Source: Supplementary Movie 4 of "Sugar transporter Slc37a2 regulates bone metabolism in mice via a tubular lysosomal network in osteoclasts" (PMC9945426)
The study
The authors examine where Slc37a2 sits in osteoclasts, the multinucleated cells that digest bone, and what it does there. They use cultured mouse osteoclasts and knockout mice.

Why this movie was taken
It views a live osteoclast, grown from mouse bone marrow monocytes, on a slice of devitalised bone. The cell expresses emGFP-tagged Slc37a2 (green), which shows where the tagged protein is, and is labelled with LysoTracker (magenta), a dye for acidic compartments. Overlap of the two looks white. Confocal time-lapse at the level of the ruffled border, the bone-facing membrane domain. Left: whole cell, with the ruffled border region outlined by a yellow dashed line, and the plasma membrane and bone surface labelled. The white box is magnified to the right as a merge, then emGFP-Slc37a2 alone and LysoTracker alone, both in inverted grey (dark = signal). Arrows mark a site chosen by the authors. Scale bar 10 µm (left panel). Frame interval not stated; no clock.

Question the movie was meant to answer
How do the Slc37a2- and LysoTracker-labelled structures behave over time at this level of the cell, including near the plasma membrane?

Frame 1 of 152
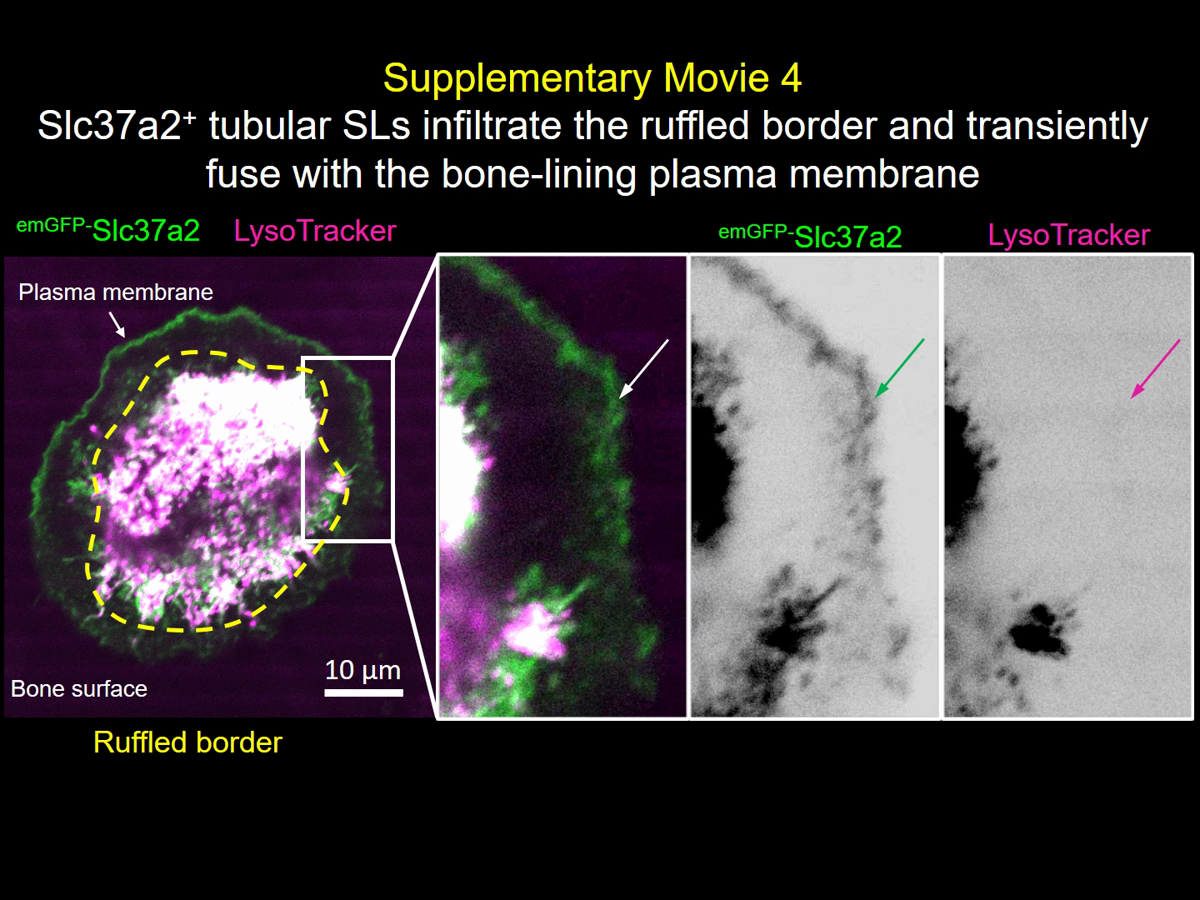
The cell is an osteoclast resorbing, or prepared to resorb, bone. In osteoclasts generally, secretory lysosomes deliver proton pumps and enzymes such as cathepsin K to the ruffled border, and fusion there both expands this membrane and releases acid and proteases onto bone. A surrounding actin-rich sealing zone confines them; it is unlabelled here, but probably occupies part of the organelle-poor belt between ruffled border and cell edge. Slc37a2 belongs to a family of sugar-phosphate transporters, and the movie asks whether the organelles carrying it are acidic, how they move, and whether they meet the plasma membrane.

At this moment the acidic compartments are concentrated inside the ruffled border, where Slc37a2 and LysoTracker overlap so densely that single organelles cannot be separated. At its margin, an acidic cluster bears thin Slc37a2-positive projections, the longest pointing toward the cell edge. LysoTracker follows it only faintly, almost to the tip. This suggests a tubular extension of a lysosome with an acidic lumen too narrow to hold much dye, though weaker acidity would look the same. The plasma membrane also carries Slc37a2 but no LysoTracker that stands out, including at the arrowed site. That could reflect earlier fusion or tagged protein reaching the surface by another route; one frame cannot show movement or fusion.

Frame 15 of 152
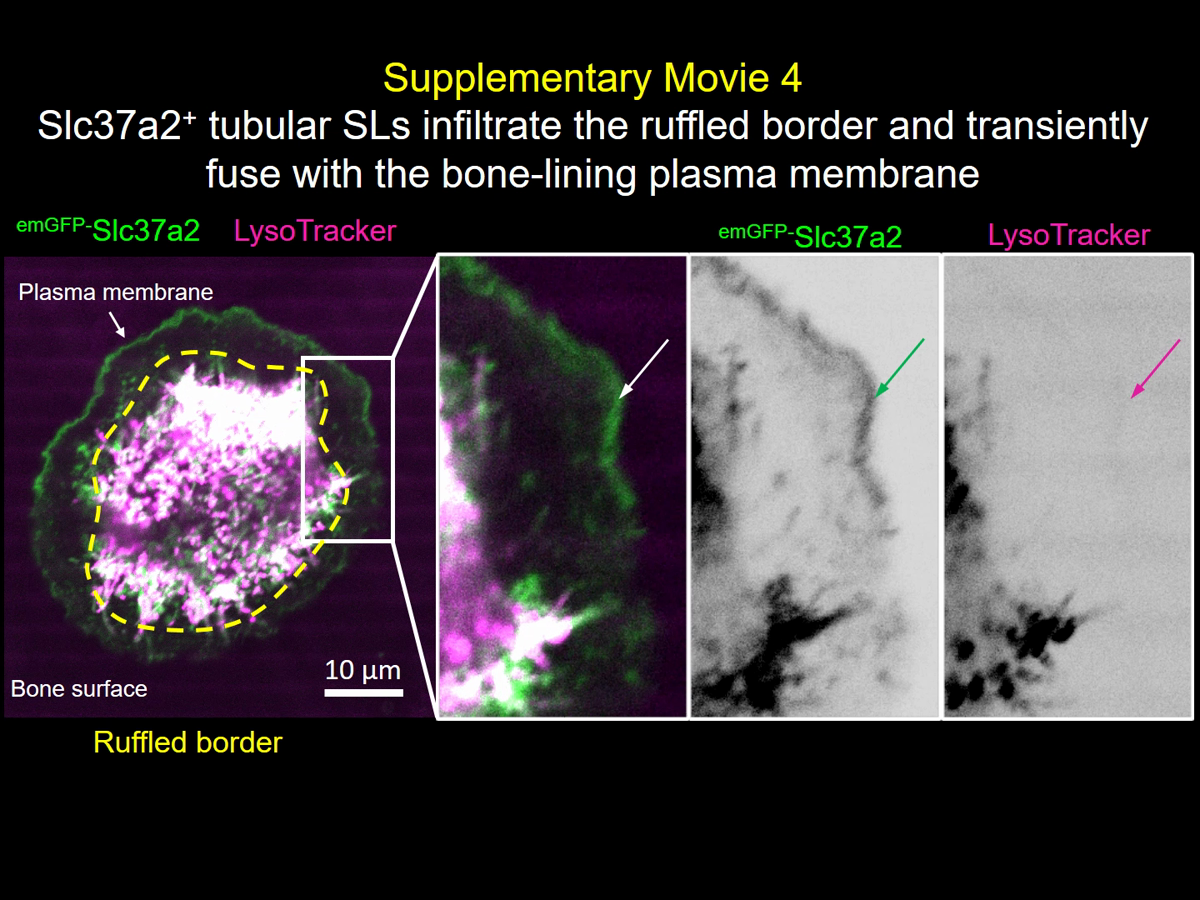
The acidic organelles at the ruffled-border margin are being remodelled, and the tubule aimed at the cell edge proves dynamic but anchored. It shortens to a stub, then a tubule lengthens again from the same cluster, at a slightly different angle, without reaching the plasma membrane. LysoTracker again runs faintly along it, so its lumen is at least partly acidic and probably continuous with the lysosome body. In other cells, microtubule motors pull out such tubules; that may apply here, but microtubules are unlabelled.

Nearby, the compact acidic mass loosens into separate bodies and thin Slc37a2-positive tubules, some carrying LysoTracker, while a few short Slc37a2-positive elements with little dye appear in the organelle-poor belt. Organelles may be dispersing or moving out of the focal plane.

The plasma membrane below the arrow bends inward and its Slc37a2 outline sharpens, suggesting local edge remodelling. The arrowed site still lacks LysoTracker, and no fusion is visible.

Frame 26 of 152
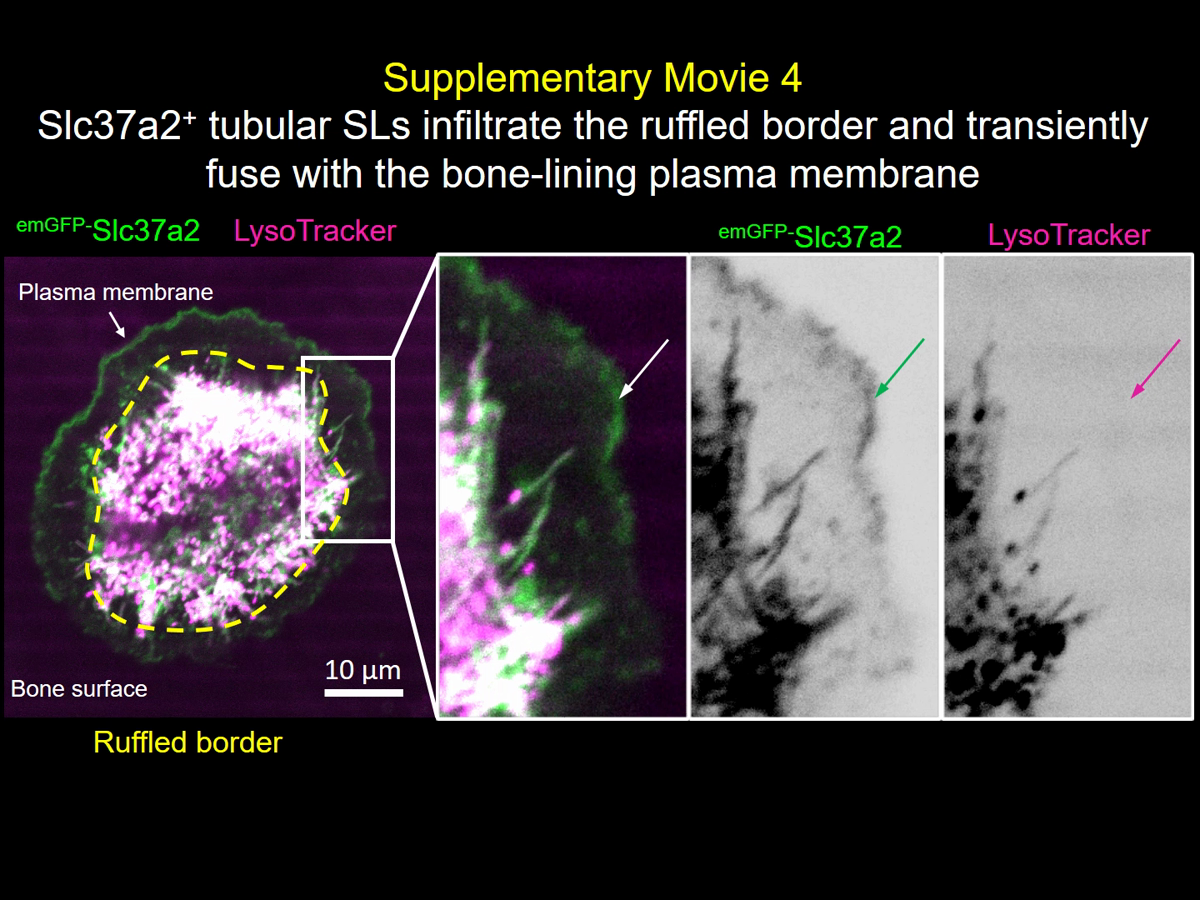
The osteoclast now sends acidic tubules from the ruffled-border margin into the organelle-poor belt. First a thin Slc37a2-positive tubule appears with a LysoTracker-bright body near its base, then a second converges on its tip and extends past it, ending roughly 2 µm short of the plasma membrane below the arrow. Another, partly acidic, lengthens along the margin toward a different stretch of edge.

LysoTracker runs faintly along the tubules but concentrates in small bulbs, some now farther out. Lysosomal content is probably moving within, or together with, Slc37a2-bearing membrane; their curved, directed paths would fit transport on microtubules, though entry from another focal plane could explain part of the sudden appearance. The short elements I described as having little dye may have been parts of these tubules, rather than separate vesicles.

The older anchored tubule stays short. The arrowed membrane remains without LysoTracker, so this is approach, not yet contact or fusion.

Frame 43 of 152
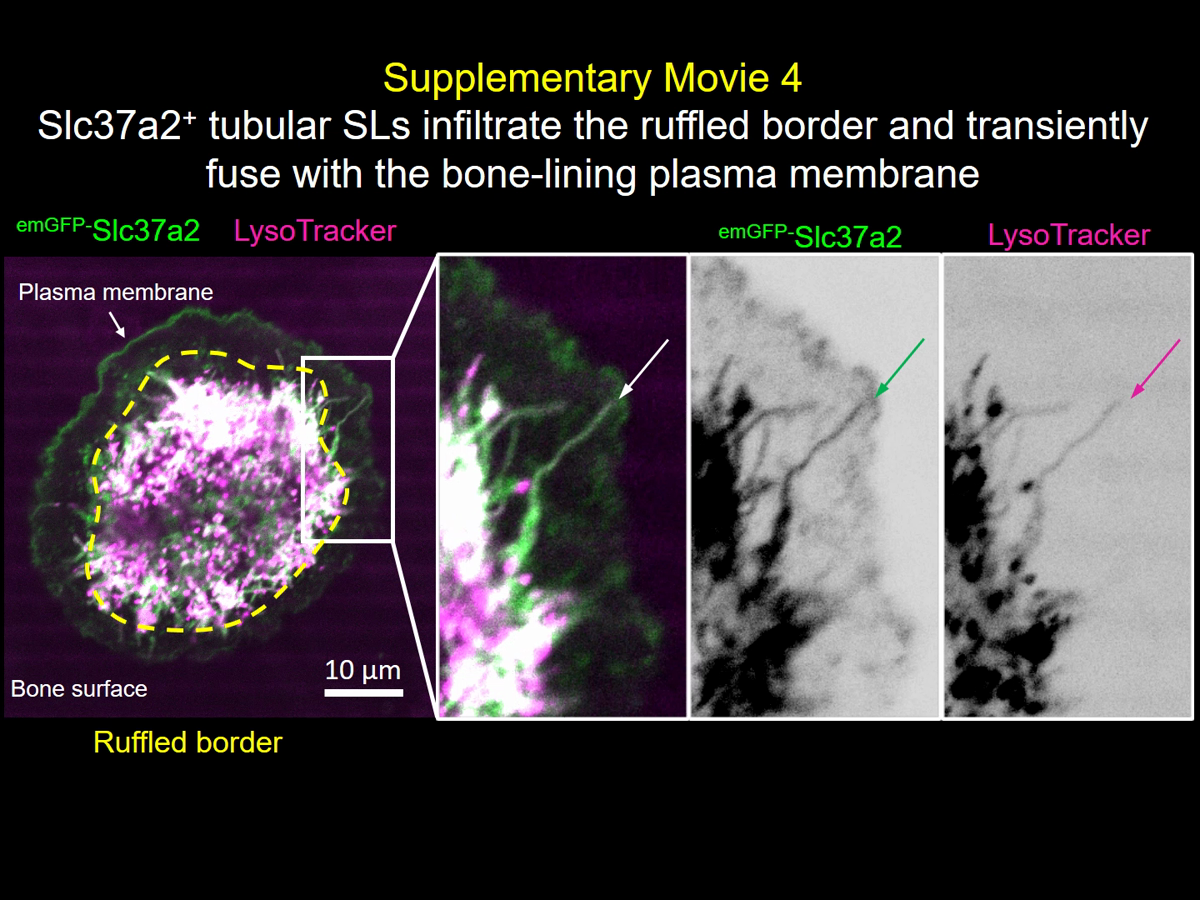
One acidic tubule has now reached the plasma membrane at the arrowed site. It grew quickly toward the edge, stalled just short while its tip bent and drew back slightly, then covered the last stretch. Faint LysoTracker runs almost to its tip, so an acidic lumen probably lies beside the membrane. Contact is not fusion: Slc37a2 in the tubule meets Slc37a2 at the surface, but the dye shows no clear loss, as might follow if the lumen opened to the outside. Docking without a pore, or close apposition below optical resolution, fits equally well.

The arrowed site is not the only place of contact. On the opposite side of the cell, a Slc37a2-positive strand carrying two dye-rich beads extends across the organelle-poor belt and appears to join the plasma membrane during the same interval.

Behind the arrowed tip, the tubule becomes aligned with the thicker Slc37a2-rich tubule nearer the margin; a LysoTracker-bright body that lay at their junction is now just beside it, probably a separate lysosome. The two tubules have either joined or come to lie along a shared track, probably a microtubule. From a second acidic body at the margin, another dye-containing tubule extends toward the same stretch of edge but stops roughly 2–3 µm short.

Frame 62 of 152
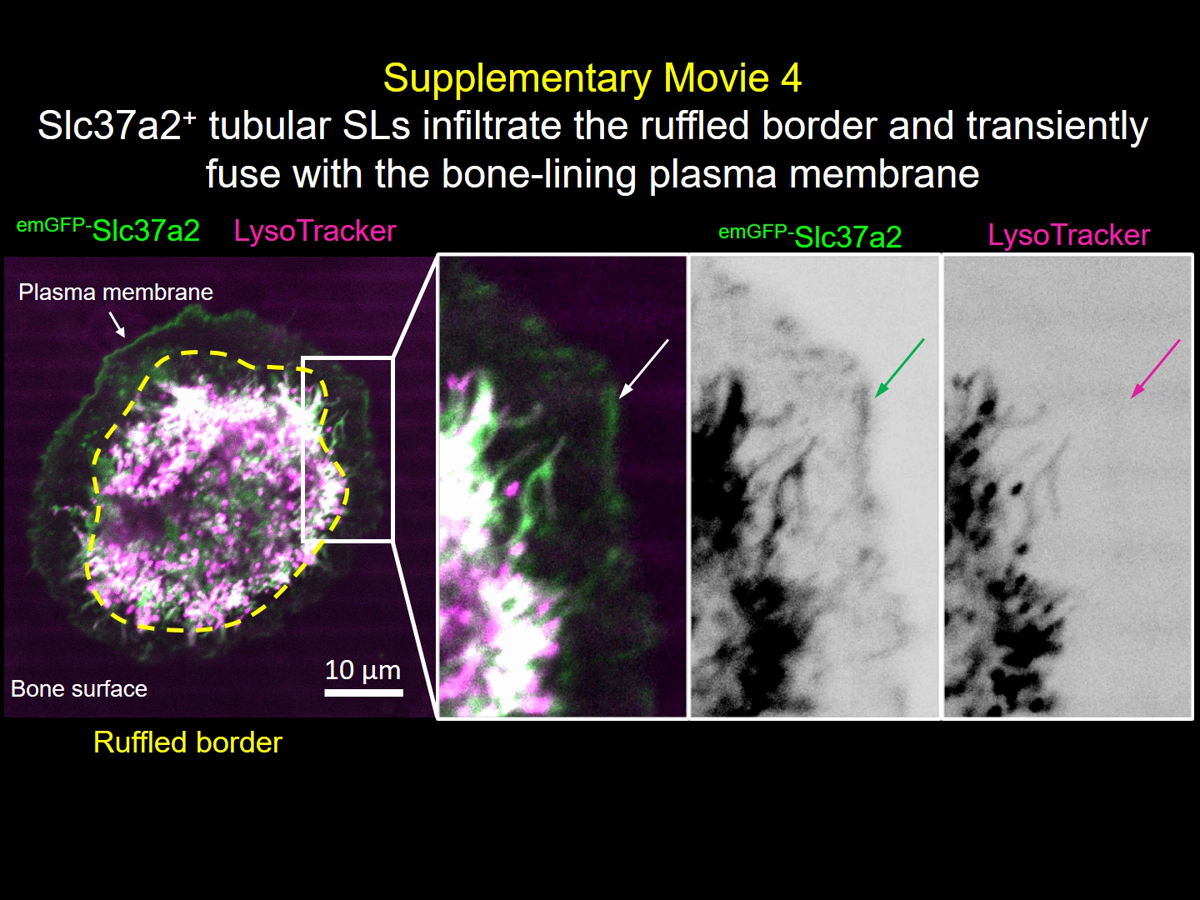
The contact proves lasting but reversible: the acidic tubule stays on the plasma membrane at the arrowed site through about six successive images, its tip bending slightly along the edge, then lets go between one image and the next. Its tip recoils just over 2 µm and then drifts farther back, so the tubule was probably under tension and held by a tether, dock or narrow fusion neck that gave way.

LysoTracker stays at about the same level in the tubule before, during and after contact. This argues against full collapse into the surface, but still allows brief fusion followed by resealing and reacidification, or docking alone. Slc37a2 looks sharper along the vacated edge; transfer from the tubule or straightening of the membrane could explain that.

The retracted tubule is forked, with a dye-containing branch turned back toward the cell interior, either a new outgrowth or folded tubule. The neighbouring tubule shortens and hooks without touching the edge.

On the opposite side of the cell, the beaded strand that had met the membrane loses the bridge between its two dye-rich beads. Later a Slc37a2-positive strand links them again, and the whole contracts into a beaded row off the edge. Fission followed by reconnection is possible, as is a bridge that briefly left the focal plane.

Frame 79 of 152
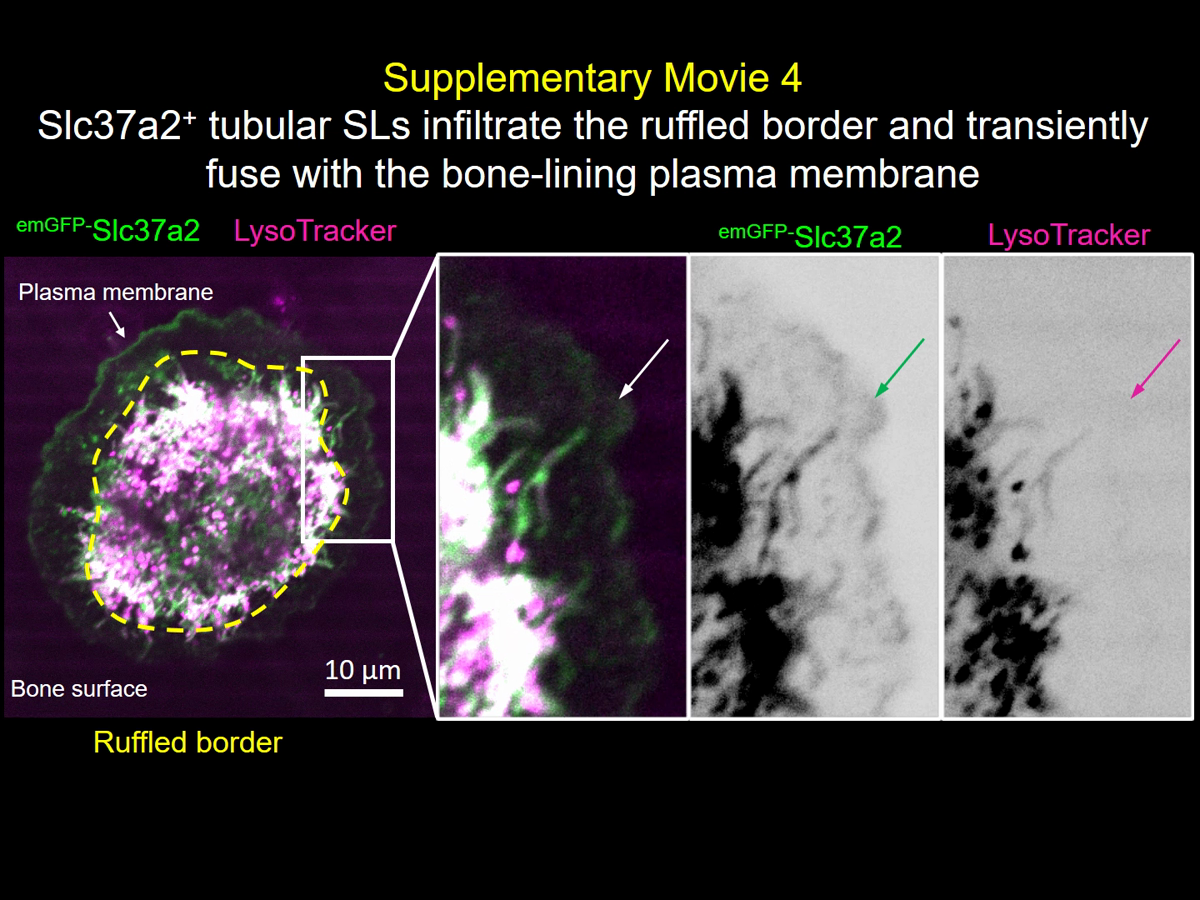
The osteoclast sends a tubule back toward the same stretch of plasma membrane. After a pause with little net growth, the Slc37a2-rich tubule lengthens from its three-way junction and now ends roughly 1.5 µm short of the cell edge below the arrow. LysoTracker follows the new arm, but more weakly relative to Slc37a2 than in the tubule that made contact, so its lumen is probably acidic yet holds less dye. That difference was absent just after release, so it need not reflect discharge at the membrane; a narrower tubule or a separate, less acidic one would also fit. Reuse of this direction fits a persistent track, probably a microtubule, though no second contact has occurred.

The inward-turned, dye-containing branch stays at the junction, favouring a branch or crossing over a folded tip. A thinner tubule draws back toward the margin as the new arm grows, so some of the earlier fork was probably separate, overlapping tubules. A LysoTracker-bright body becomes prominent at the network's base and may supply content, although a focal shift is possible.

The sharp Slc37a2 outline at the vacated edge fades and turns uneven as the membrane reshapes, consistent with lateral spread, membrane retrieval or loss of focus; it is not a lasting deposit.

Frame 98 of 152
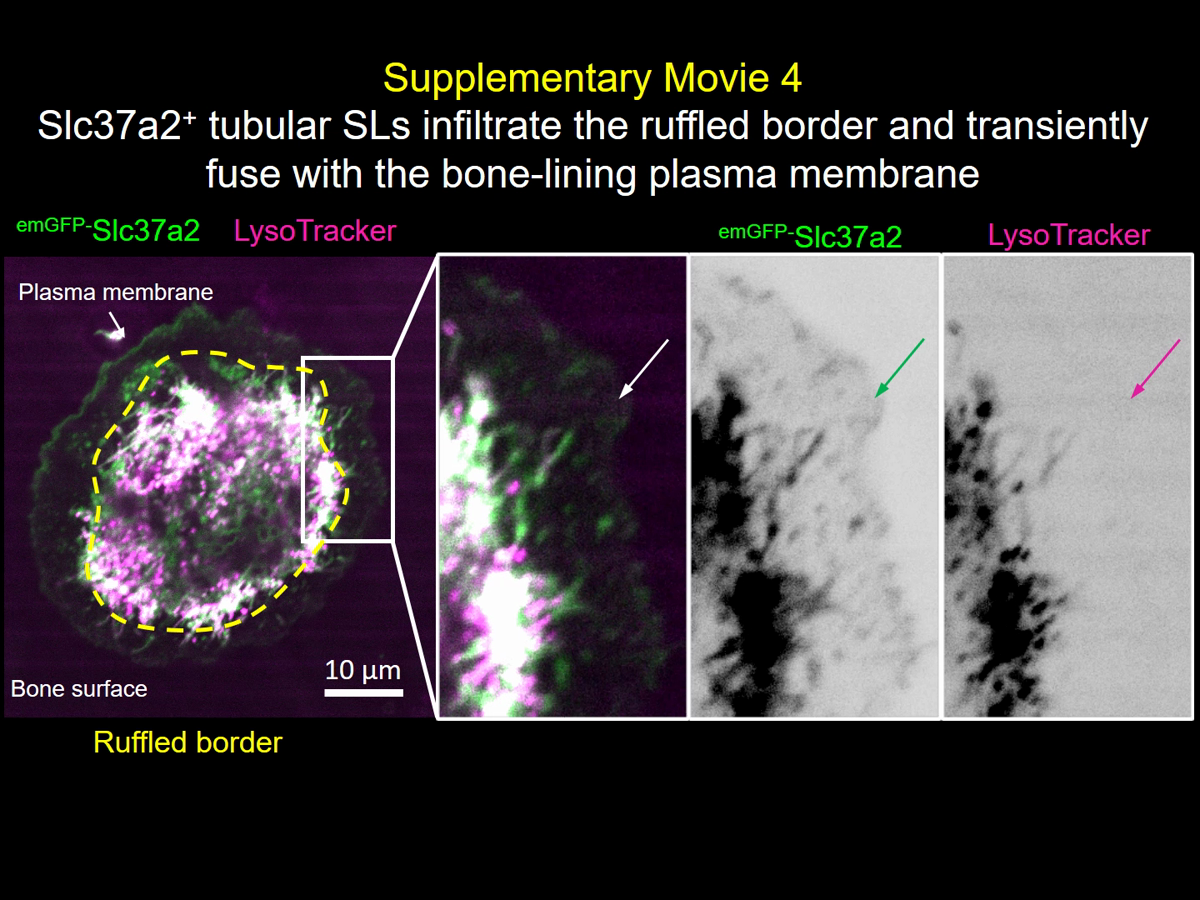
The osteoclast holds its tubule in reserve rather than making a second contact. The arm aimed at the plasma membrane stays straight, slips back by about 1 µm, and ends about 2–2.5 µm short of the edge near the arrow. LysoTracker is now weak along its outer half, and part of what remains lies beside the arm, probably in an adjacent tubule. Whether this arm keeps an acidic lumen is therefore uncertain. A straight, stalled arm suggests continued attachment to a track or tether.

The inward-turned branch fades from beside it, leaving mainly the outward arm, so it was probably a transient branch or a crossing tubule that retracted, detached or left focus.

At the cell edge, Slc37a2 breaks into patches. One elongated stretch below the arrow compacts into a spot that separates from the edge and shows no more LysoTracker than the plasma membrane does. This could be endocytic retrieval of surface Slc37a2 or membrane folding as the edge reshapes. The spot formed away from the former contact site, so it cannot be traced to protein delivered there.

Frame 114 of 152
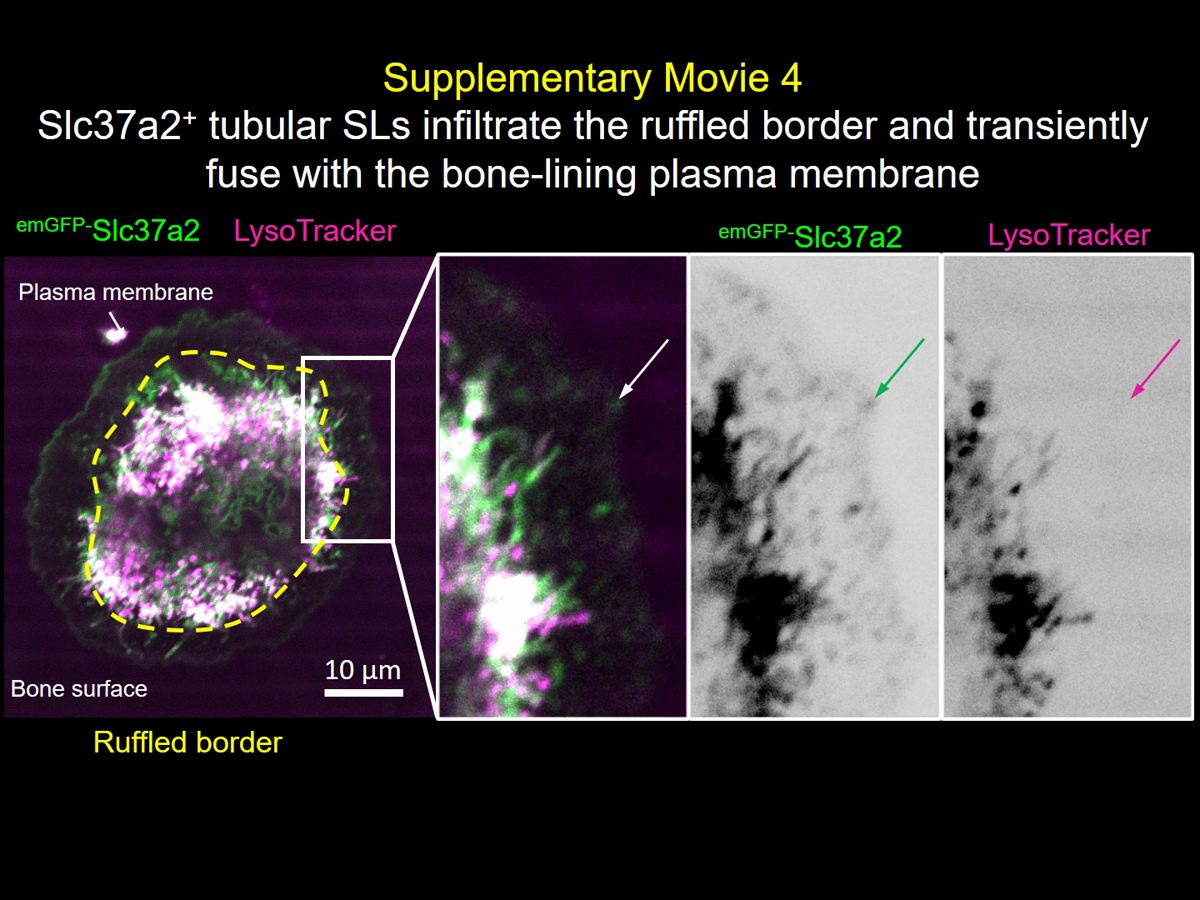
The osteoclast is withdrawing its outward tubule while a second acidic organelle extends. Near the arrow, the Slc37a2-rich arm stays straight for most of the interval, then shortens by about 1 µm and remains detached from the plasma membrane. LysoTracker persists in a thin strand here that is partly offset from the arm, so it probably belongs to an adjacent tubule, unless movement between channels explains the offset.

From the large acidic mass farther along the margin, a short projection emerges late and grows quickly to roughly 2 µm. It carries much more LysoTracker relative to Slc37a2 than the thin tubules, so outgrowing lysosomal carriers probably differ in composition or volume. It has not reached the edge.

Centrally, acidic organelles thin out, exposing looping Slc37a2-positive membranes with little dye; redistribution or a focal shift fits. The spot near the cell edge persists without LysoTracker, showing no acidification if it is an endosome.

